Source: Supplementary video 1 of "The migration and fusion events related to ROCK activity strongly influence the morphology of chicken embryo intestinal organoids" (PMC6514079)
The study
The authors isolate fragments of intestinal epithelium from 19-day-old chicken embryos (Ross 308), embed them in Matrigel mixed 1:1 with the tissue suspension on porous culture inserts, and follow the cultures by time-lapse microscopy. Elsewhere in the study they test bacterial lipopolysaccharide and a ROCK inhibitor (Y-27632).

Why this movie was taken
It is part of the basic description of the cultures. The caption names no added treatment, so this is probably the standard condition. Single grey-scale panel from an inverted microscope, with no fluorescent marker described; the objects are tissue fragments and the organoids grown from them. Recording began about 1 h after the culture was set up. Stated interval 30 min over 68 h, played at 7 frames per second. The printed clock runs from 0000 to 2:20, apparently days:hours (68 h), but the file has only 98 frames, so the exact frame spacing is unsure. Scale bar 100 µm.

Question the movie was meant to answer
How do the embedded tissue fragments and organoids behave over nearly three days in culture?

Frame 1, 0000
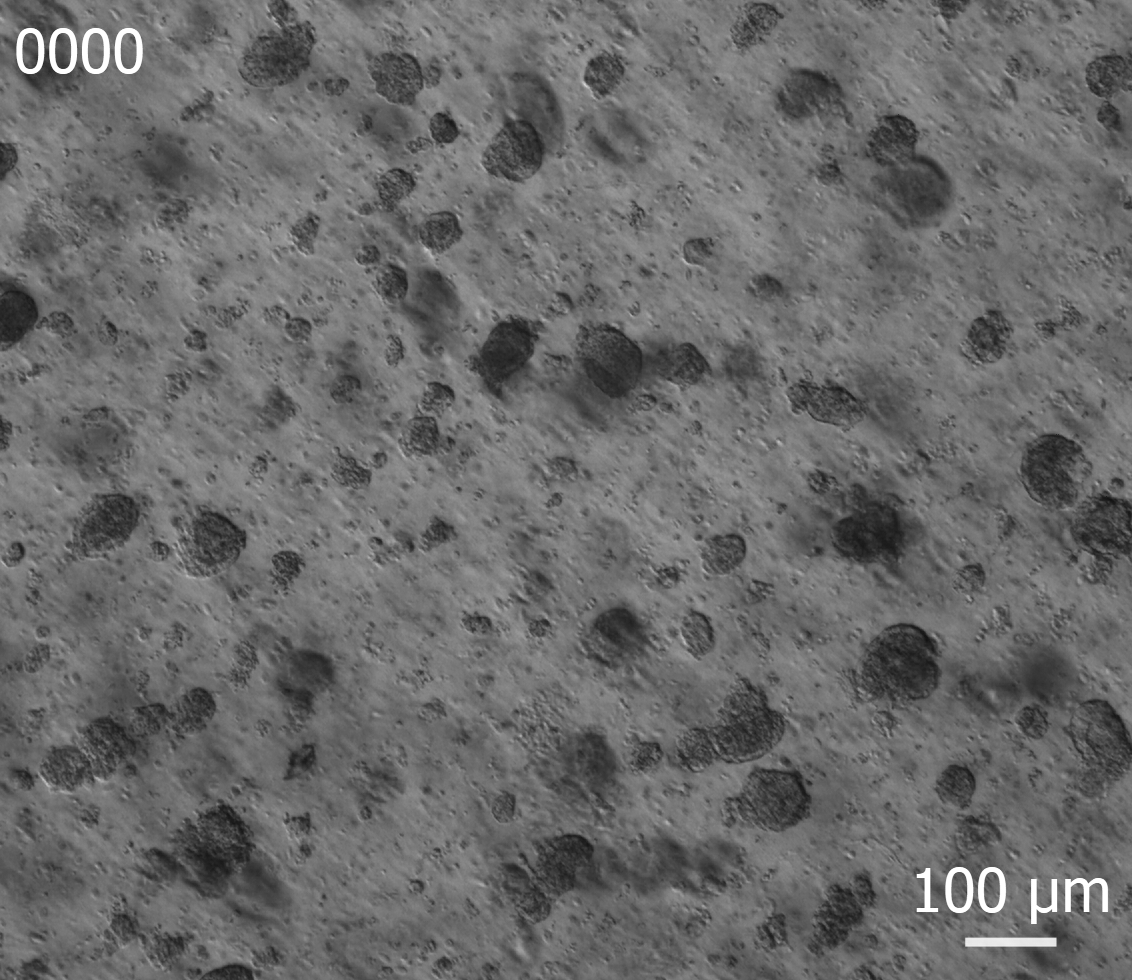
The movie follows pieces of intestinal epithelium from chicken embryos two days before hatching, when villi are well formed but crypts are still rudimentary and cells along the villi can still proliferate (PMC9929584). Each piece is a sheet of polarised cells joined by cadherin junctions and normally anchored to a basement membrane. Isolation removes much of the mesenchyme and its Wnt and other niche signals, though not all: similar chick preparations still contain myofibroblasts, which grow out into Matrigel (PMC6021282). Matrigel, rich in laminin, replaces part of the lost support by engaging integrins, which in other epithelia limits detachment-induced death (anoikis) and orients apical-basal polarity. Fragments containing stem or progenitor cells could then seal, pump fluid into a lumen and grow; those without them would probably shrink or die. The recording tests which fate prevails, and whether neighbours stay separate or join.

About an hour after embedding, the tissue is still a mixed population of fragments, mostly some 30–100 µm across and suspended at several depths in the gel. Many are already compact and rounded with smooth edges, suggesting that cut sheets have folded or contracted under actomyosin tension; others remain ragged, with loosely attached cells. Few show a clear cavity, though dense tissue could hide one. Single cells and debris from the isolation lie between them, and several fragments already touch, but one frame cannot show whether they are joining.

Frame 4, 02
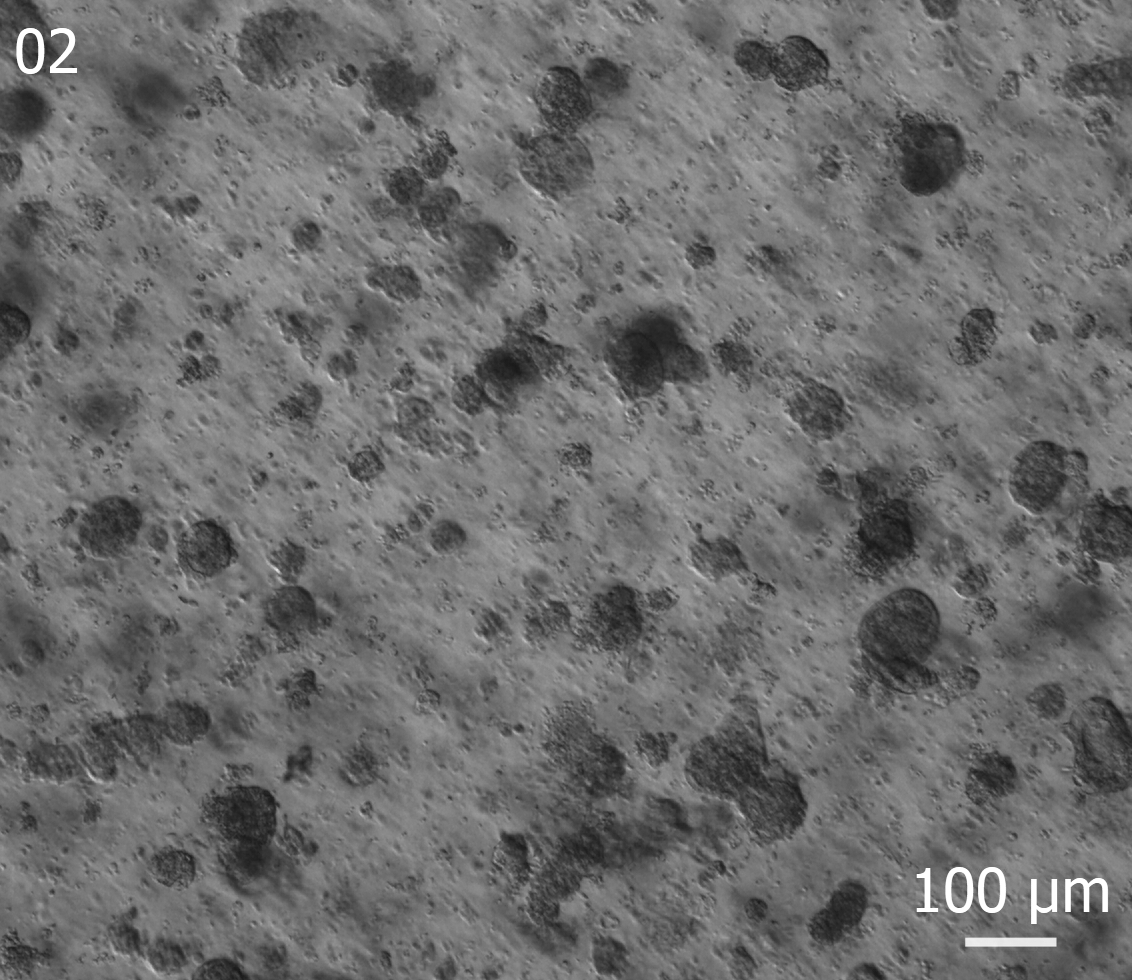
Within about two hours the fragments have begun to gather, so neighbours are not simply sitting where they were embedded. In the upper part of the field, two fragments close a wide gap and touch, and three small ones draw into a cluster. Lower down, two larger fragments meet and now form one continuous mass. Movements of tens of micrometres in different directions argue against stage drift or one-way settling.

Cells at the fragment surfaces probably grip the laminin-rich gel through integrins and pull with actomyosin, so that neighbours tow each other through the shared matrix. Local gel relaxation could contribute, as could contaminating mesenchymal cells. Once surfaces touch, cadherins could bind them together. Some apparent joins, such as the darkening pair near the centre, may just be overlap at different depths.

Fragments are also rounding: one large piece now has a smooth, sharp margin, although a ragged tail remains. No clear lumen has opened, so this is aggregation and reshaping more than growth.

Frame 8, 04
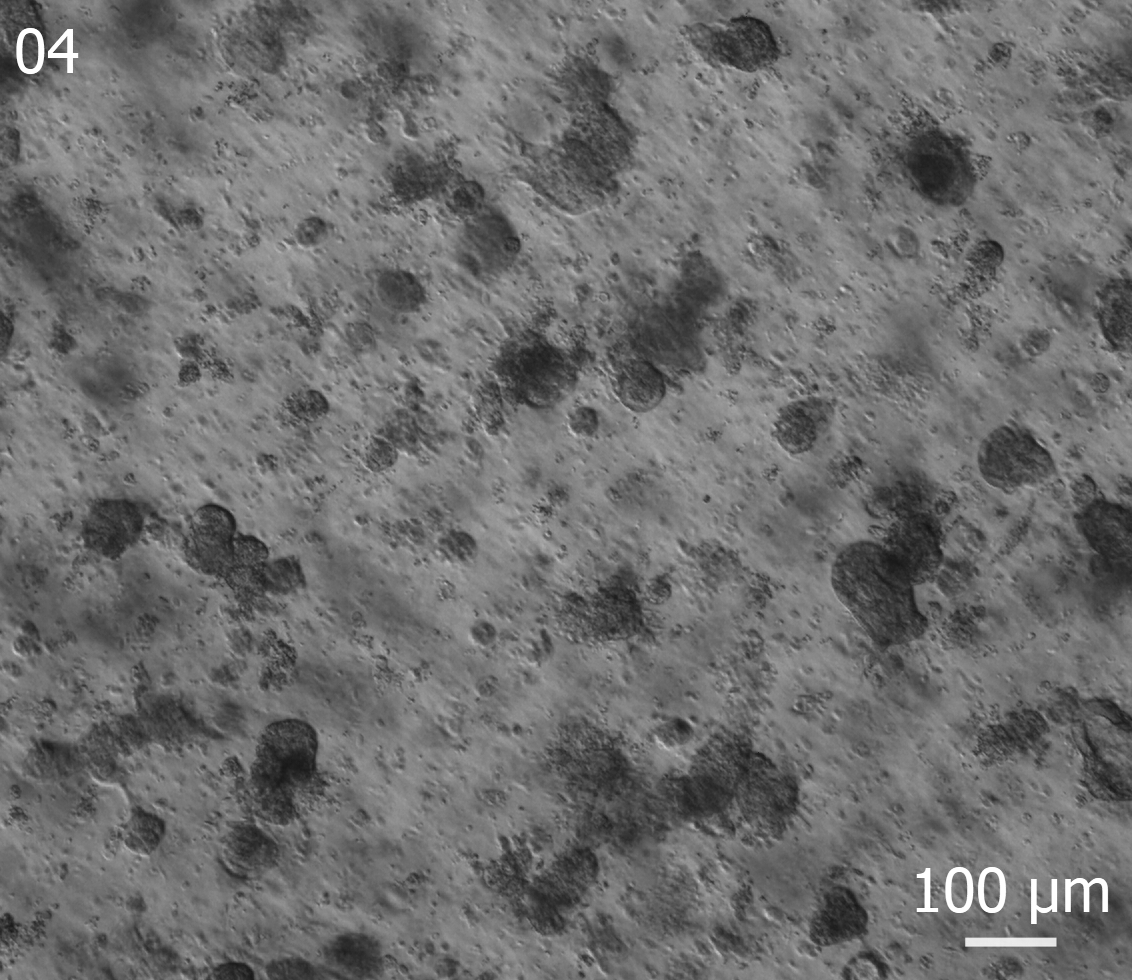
Aggregation has moved on to adhesion, with touching fragments now reshaping as joint bodies. On the right, the large smooth fragment closes a gap of a few tens of micrometres to its ragged neighbour within about an hour. The two first form an end-to-end column, then pivot into a bent body as the smooth one's tail is drawn out into a taper. They turn together, so they are probably attached, but a deep notch remains between them and their tissues have not visibly blended. In other cell aggregates, cadherin contacts spread first, and cortical tension rounds the pair more slowly.

Similar joining happens elsewhere: a touching pair near the top becomes one compact body, and on the left a fragment travels up to a neighbour, forming a lobed chain. Near the centre, a round fragment keeps its own outline while the blurred mass behind it shifts away, favouring overlap there.

Loose cells fringe several fragments, perhaps shed or dying. No lumen is evident.

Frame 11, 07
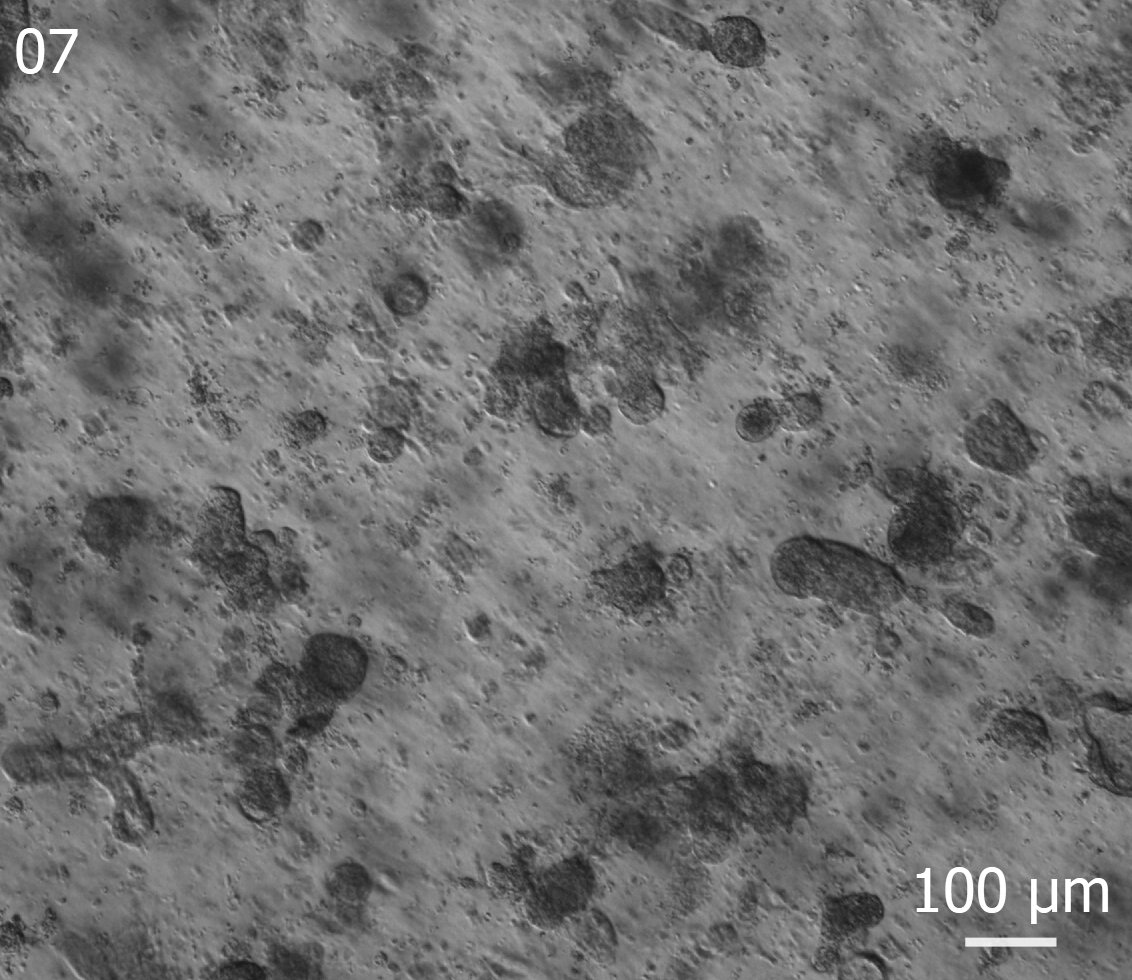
Joining continues, but some contacts come undone, so touching does not commit fragments to fuse. On the right, the smooth fragment swings away from its ragged neighbour and straightens into a sausage-shaped body, keeping at most a narrow contact at its tapered end. The attachment I inferred earlier was therefore weak or local; probably its own cortical tension and pull on the gel outweighed the shared adhesion.

Elsewhere contact leads to incorporation. Near the upper right, a small fragment travels up to a dense aggregate and is no longer distinguishable as a separate body. At lower left, a fragment on a thin strand becomes the rounded tip of a thick side branch, suggesting cells have moved into or contracted along that bridge.

Near the centre right, one compact piece resolves into two joined spheres, through constriction or because two pieces had overlapped. A few spheres now show a paler rim around a darker core, perhaps an organising epithelial wall, but no lumen is clear.

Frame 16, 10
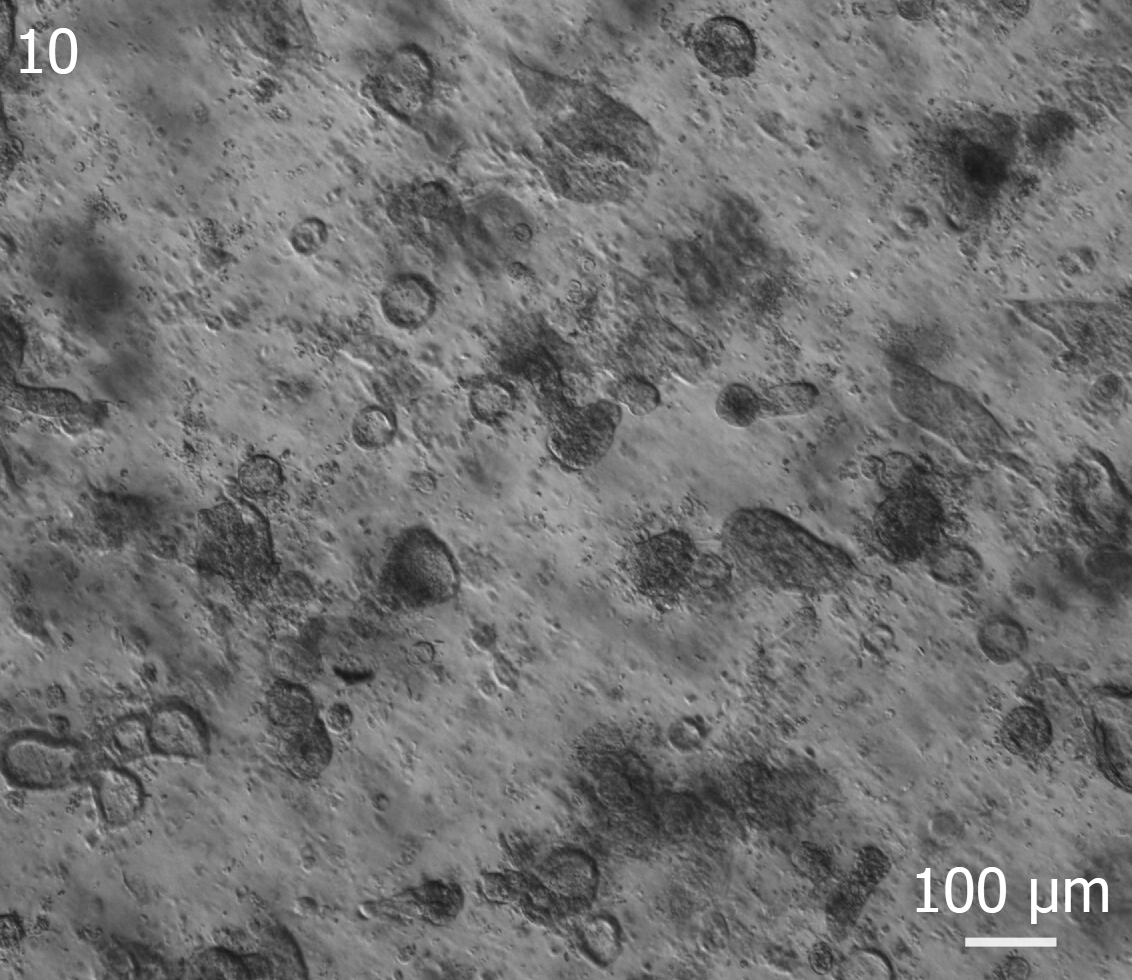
Lumens now seem to be opening, a shift from pure aggregation toward organoid formation. Several small spheres clear into thin-rimmed, pale-centred bodies. An oval piece beside the ragged aggregate on the right rounds into such a sphere, and the branched body at lower left swells into lobes with pale interiors. In other intestinal epithelia, tight junctions seal the wall and chloride secretion draws water into an apical cavity. That probably happens here, since three hours is too short for much growth by division. Loss of dying core cells, or spheres coming into focus, could contribute.

Movement continues, and contacts still break. On the left, the large sphere pulls out of its chain, draws a tail, then rounds again more than 100 µm away, leaving cells and a dense remnant behind. The sausage-shaped fragment moves off its ragged neighbour toward another aggregate. Elsewhere, a compact piece stretches into a long spindle and a large fragment near the top grows a taper, suggesting strong traction on the gel or by attached cells.

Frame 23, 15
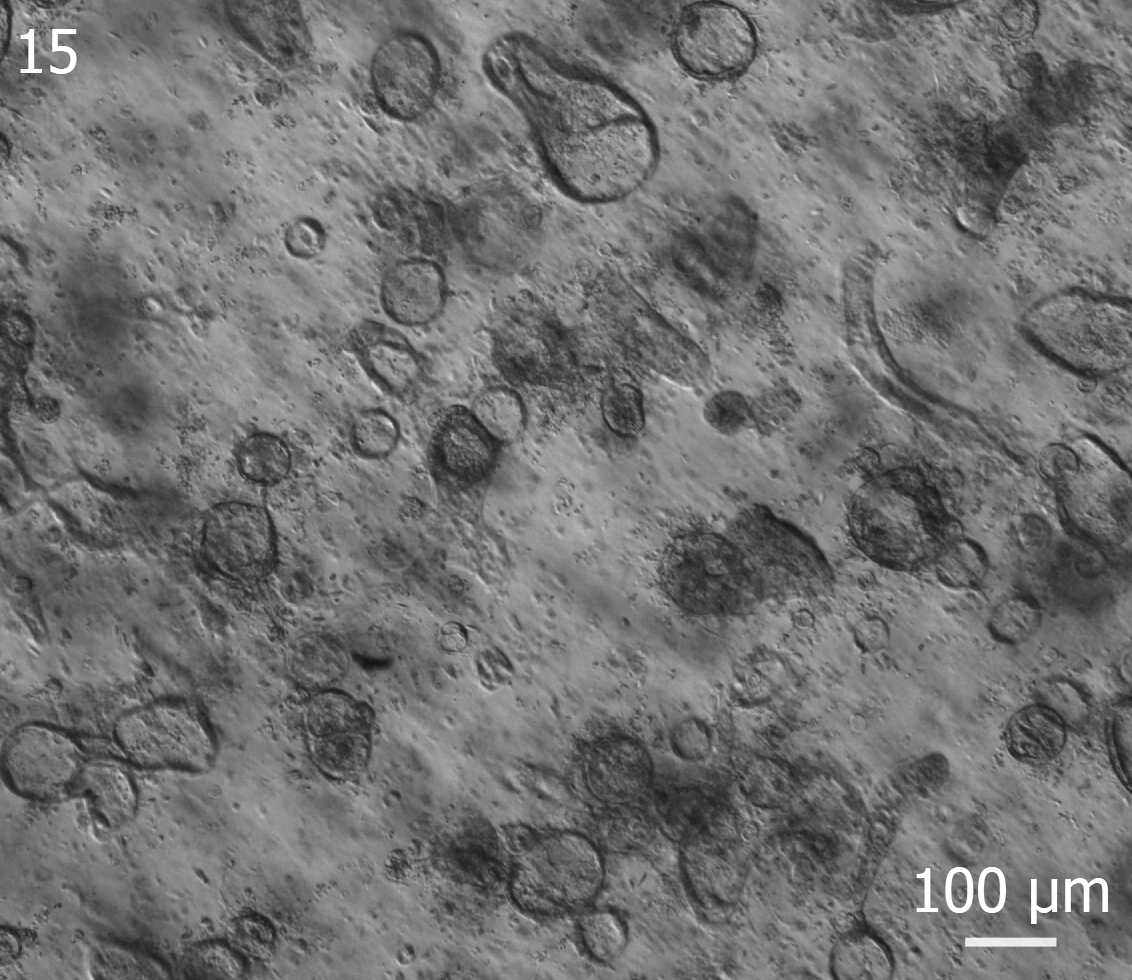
Lumen formation now spreads across the culture, and fusion reaches the cavities themselves. The sphere at the top swells from roughly 60 to nearly 90 µm across, about tripling its volume in about five hours while its interior clears. That pace again favours fluid secretion into a sealed cavity over division. The tapered fragment beside it becomes a clear, sharply walled flask, and the dense aggregate at right hollows out, perhaps also by clearing dead core cells.

In the lobed body at lower left, two neighbouring lobes become one oval cavity, so the wall between them has probably opened or retracted. A nearby pair shares an outline but keeps an internal partition, as the flask seems to, possibly unfinished fusion or folded epithelium.

Traction persists: the dark sphere travels about 140 µm, trailing cells, and stops against a thin-walled sphere without merging. The sausage-shaped fragment shortens against its ragged neighbour, while the spindle at right narrows into a long curved band.

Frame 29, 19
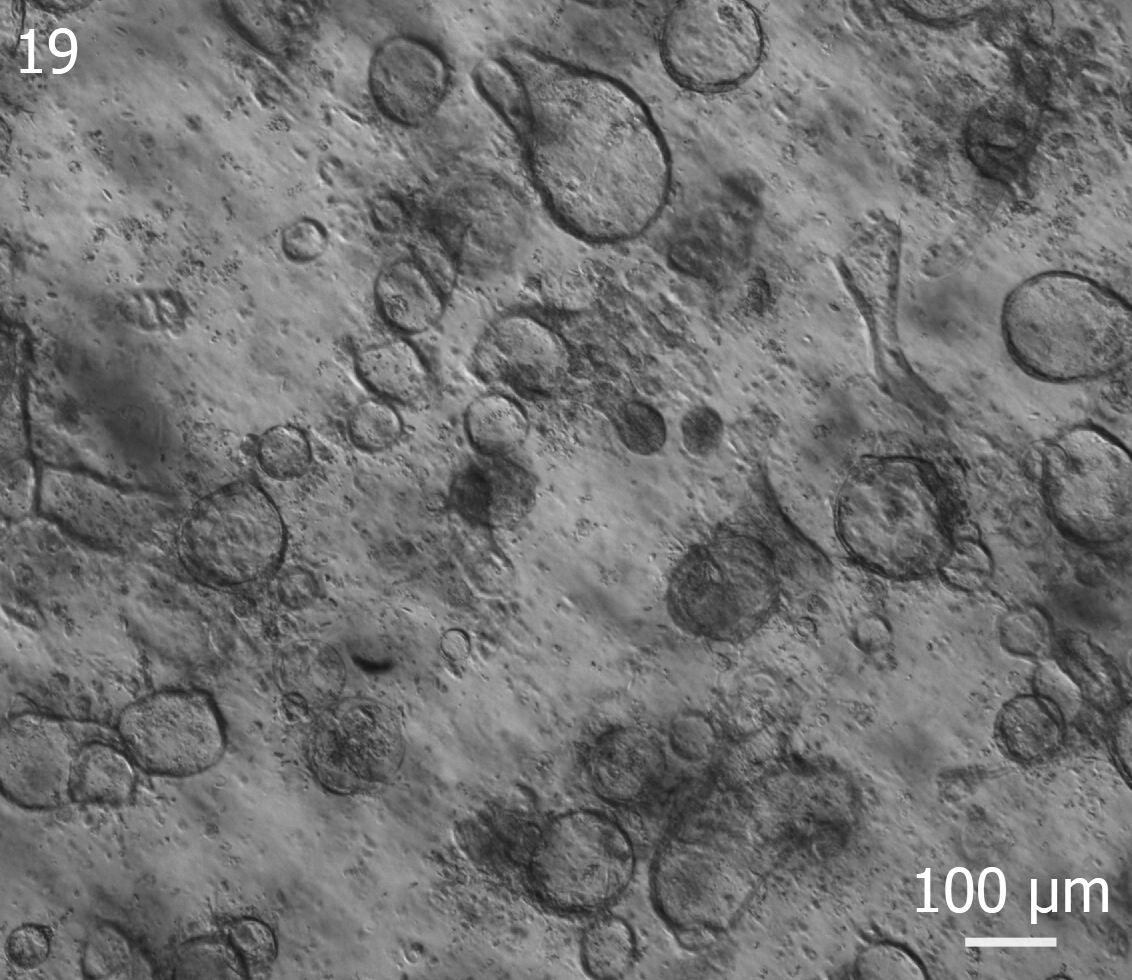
Fusion now runs to completion in the largest organoid: the wall dividing the flask comes free at one end by clock 16, shortens toward the opposite side to a stub by 18, and is all but gone by 19, leaving one cavity about 150 µm wide. Shortening of a free-ended septum favours an opened partition that recoils, though a fold that flattened remains possible. Swelling could have helped by stretching the wall; in MDCK cysts, neighbouring lumens fuse by breaking the junctions between them, driven by luminal pressure (PMC12238380).

Lumen expansion continues elsewhere. The sphere at the top widens from about 90 to 110 µm, and the pointed sac at the right edge becomes spherical, as expected if fluid pressure evens out wall tension. A clear cyst rounds out of the ragged central aggregate while the remainder loosens into scattered cells, probably non-viable or non-epithelial. Pale lobes in the lower cluster join into one bent sac.

The sausage-ragged pair compacts into a dense sphere, leaving a strand behind. Two small dark spheres approach each other but remain solid, so lumen formation is uneven. Traction persists: cords at left pull straight, and the curved band shortens and splits into a fork.

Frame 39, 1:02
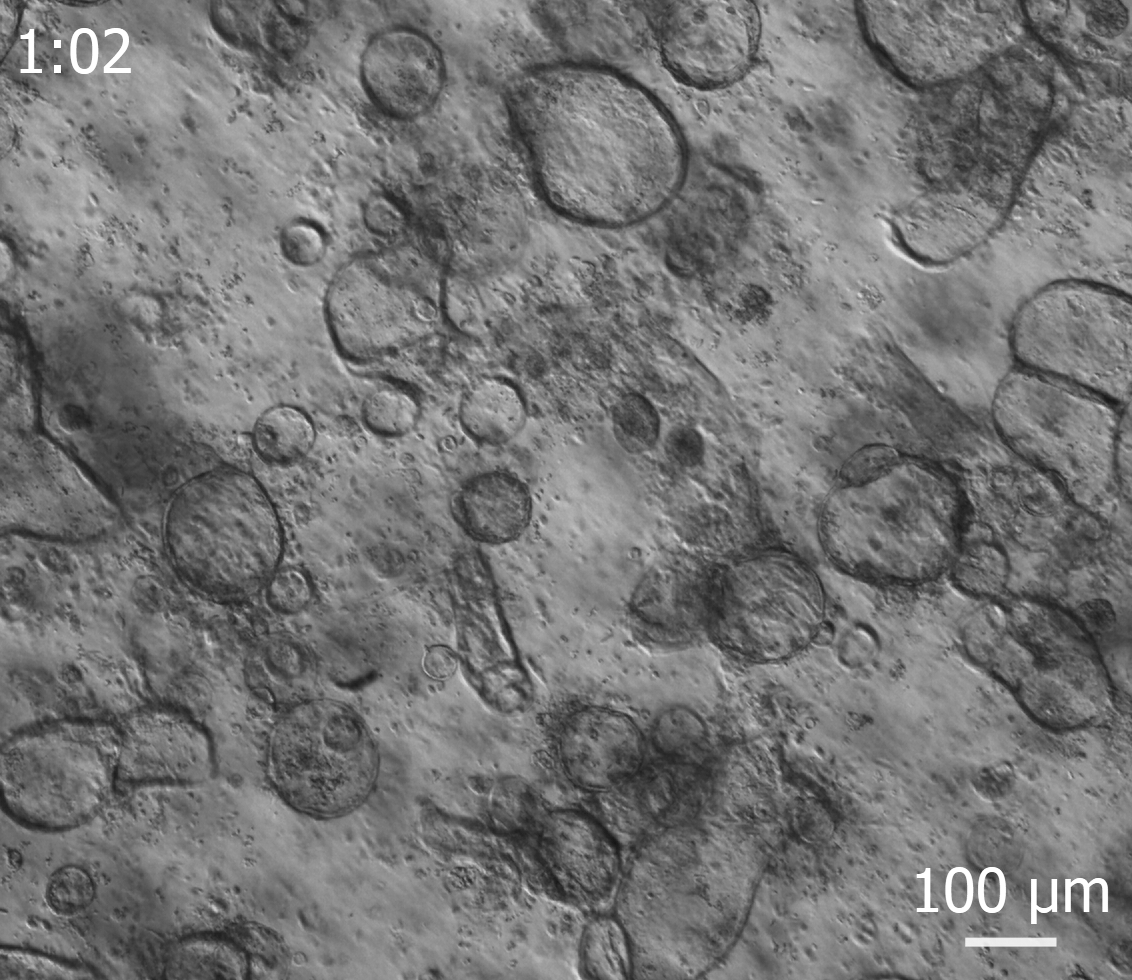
Fusion now dominates, and walls between joined organoids again open only after a delay. Left of centre, small neighbouring cysts become one partitioned body by clock 21. Its upper partition disappears by about 23, but the lower one still stands at 1:02, while the compartment beneath it flattens and loses its clear outline; that lumen may be collapsing or about to join. The largest organoid draws its side neck into a nearly spherical cavity, consistent with wall tension and luminal pressure. At right, two spheres meet near clock 23 and flatten into a straight shared wall, as adherent, pressurised cysts should. That wall still holds, so adhesion precedes any joining of the lumens. Below them, small spheres and a dark piece assemble into a lobed sac.

Migration itself seeds a new organoid: the strand of cells trailing the dark sphere becomes a thin-walled tube nearly 200 µm long with a partitioned tip, then parts from the sphere about 1:02. Cells left behind can therefore reorganise into an epithelium around a lumen.

Growth can also fail: the cyst that emerged from the central aggregate vanishes within an hour at clock 21, leaving scattered cells. Rupture or collapse seems likelier than a focus shift. The fork retracts and spreads into a fan-like sheet, perhaps after losing an anchor. The small dark pair stays solid.

